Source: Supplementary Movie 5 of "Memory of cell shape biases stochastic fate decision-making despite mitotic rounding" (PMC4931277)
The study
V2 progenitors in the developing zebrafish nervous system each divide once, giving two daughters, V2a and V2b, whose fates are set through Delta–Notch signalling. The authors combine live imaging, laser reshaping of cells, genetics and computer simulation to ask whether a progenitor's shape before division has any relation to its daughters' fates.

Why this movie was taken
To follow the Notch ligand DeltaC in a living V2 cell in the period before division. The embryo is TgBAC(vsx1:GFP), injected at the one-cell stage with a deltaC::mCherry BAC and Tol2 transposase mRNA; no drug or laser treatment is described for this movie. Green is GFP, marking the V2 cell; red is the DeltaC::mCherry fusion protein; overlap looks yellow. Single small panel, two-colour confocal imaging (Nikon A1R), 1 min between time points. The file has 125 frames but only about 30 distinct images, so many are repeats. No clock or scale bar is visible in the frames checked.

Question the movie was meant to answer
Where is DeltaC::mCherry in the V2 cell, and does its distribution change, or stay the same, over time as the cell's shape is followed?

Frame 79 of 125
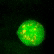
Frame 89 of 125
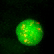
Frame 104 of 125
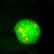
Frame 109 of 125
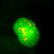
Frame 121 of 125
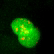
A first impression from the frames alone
DeltaC's old-axis bias becomes largely a bias across the division axis, so the furrow cuts through the ligand-rich side. Seen: DeltaC compartments form a chain (frame 89), then a straight line across the cell (97), which tilts to an oblique band (100). That band runs roughly parallel to the axis along which the cell elongates about two minutes later (109). The notch then opens on the same flank, and the band and cluster straddle the waist (109-121). Inference: the band may line one side of the spindle. A bias that survives rounding along the old axis would then be partly shared out, because division is oblique. The lobe nearer the tapered side still shows more DeltaC at 121, but the excess may be smaller than the earlier bias suggests. If general, the angle between the ligand bias and the spindle, not the bias alone, would set inheritance.

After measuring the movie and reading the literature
Oblique division may split one-sided Notch ligand
In the one filmed zebrafish nerve progenitor that could be tested, a Notch ligand lay mostly on the formerly pointed side and the cell divided obliquely to that side, so both daughters received ligand; any excess in the daughter nearer the old point was too uncertain to tell from zero.

First, what could not be tested. The claim needs a spindle marker, depth, many cells and daughter fates; this file has one cell, one division and none of these. Its quantitative core is also weak: with 10-13 ligand spots per image, the DeltaC offset along or across the division axis differs from zero in 0 of 7 images.

A V2 progenitor starts as a teardrop, rounds up and divides. The reader proposed that DeltaC on the formerly pointed side lines up before division and that the cleavage plane cuts through it, sharing out the old bias.

What is seen: the file holds 25 distinct one-minute images. Spots form a line on the left at frames 89-100. A straight strip holds 70-74% of the signal at 89, 94 and 99, more than spots placed at random in the whole cell (p=0.005 each, uncorrected; planted lines found in 46 of 50 trials). But 4 of 18 earlier images also pass p<0.05, and if the left-side richness is taken as given the line is unusual in 0 of 7 images. It is parallel to the division axis in 2 of 7.

Oblique division is clear: old axis 167-176 deg, division axis 120-127 deg. The old tapered half holds 77-84% of DeltaC at 94-119, while the upper-left lobe gets 57-68% with about half the area, or 54-82% when whole spots are assigned. Both daughters receive ligand. Against the headline, the offset across the axis exceeds that along it in only 1 of 3 images after elongation, the flank excess is gone at 119, and the old-axis offset vanishes at 24-29 before it returns. The notch opens on the lower-left in 3 of 3 images, but midzone ligand lies near the middle of the waist and its enrichment is significant in 0 of 7 images.

Simple geometry explains this best: a weak one-sided bias cut by an oblique plane. A spindle-lining band is untested.

The paper shows this cell in Fig 5c and quantifies DeltaC distance, without direction, to -5 min. It plots division angles for 314 cells, and its model lets plane and Delta vary separately. So the principle is already there; the measured ligand-to-plane relation in this cell is what is left. Oblique division recurs in 1 of 1 other movie measured; the ligand part in 0 of 0 testable. DeltaD and Sara endosomes are known to gather at the midzone of zebrafish precursors, and dependence of inheritance on spindle alignment is general.

Next: measure, in 3D, the DeltaC-to-division angle and daughter shares in the authors' 22 cells.

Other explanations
1. Spindle exclusion or vesicle transport shapes the band and gathers DeltaC at the midzone (about 30%; can coexist with geometry). For: chord-like line about 5 px from the cell centre, parallel to the division axis in 2 of 7 images; about 2x at the midzone at 109-114; DeltaD and Sara endosomes converge there in published work. Against: midzone significant in 0 of 7 images; lines also at 54, 69, 74, 84; strip 20-40 deg off in 5 of 7; authors place DeltaC at the surface. No marker.

2. Chance alignment of few spots on a side that is already rich (about 45% for the band alone). For: conditional null rejected in 0 of 7; similar lines earlier; angle wanders. Against: whole-cell null rejected in three consecutive images.

3. Projection or single-plane effect (about 30%; not excludable). For: no depth information in the file. Against: a line on the left is seen in several consecutive images; the green centroid stays within 0.03 radius of the mask centre, which argues against lopsided thickness but does not settle depth.

4. Green bleed-through or thickness: under 5% for the left bias because green is centred; it contributes to the midzone excess (green 1.15-1.23x).

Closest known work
Nearest: PMC4931277 (source; opened, read in part). Same cell and, in its model, the same principle: a Delta bias cut by a variable plane. Left as new: only the measured DeltaC distribution relative to the division plane in this one cell.

PMC12663461 (opened, passages): zebrafish forebrain radial glia; internalized DeltaD endosomes converge on the central zone at anaphase, then go to the posterior daughter. Same: Notch ligand at the midzone and unequal inheritance. Differs: DeltaD, antibody-labelled endosomes, directed movement along the division axis.

PMC11006876 (opened, passages): zebrafish spinal cord precursors; Sara endosomes with Notch cargo at the central spindle, symmetric and asymmetric pools. Differs: no DeltaC and no cell-shape bias.

PMC5467175 (opened, passages): fly sensory precursors; Notch and Delta in Sara endosomes go to the central spindle, then pIIa.

PMC4734650 (opened, passages): review; spindle alignment with the polarity axis is needed to segregate determinants, the general form of the proposed rule.

PMC5706957 (not opened, abstract seen): fly neuroblast spindle alignment with determinant domains.

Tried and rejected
Principal axis of red in the left half: confounded by half-disc shape. Saturation, strong bleaching or spliced frames as cause: rejected. Green thickness as source of the left bias: rejected. Ligand concentrated beside the notch: not supported, it lies near the waist centre. Movie 6 as a repeat: no division. First strip test failed on a coding error, rerun. Search for the original paper on DeltaD endosomes, Par-3 and dynein did not return it; I rely on its description in PMC12663461.

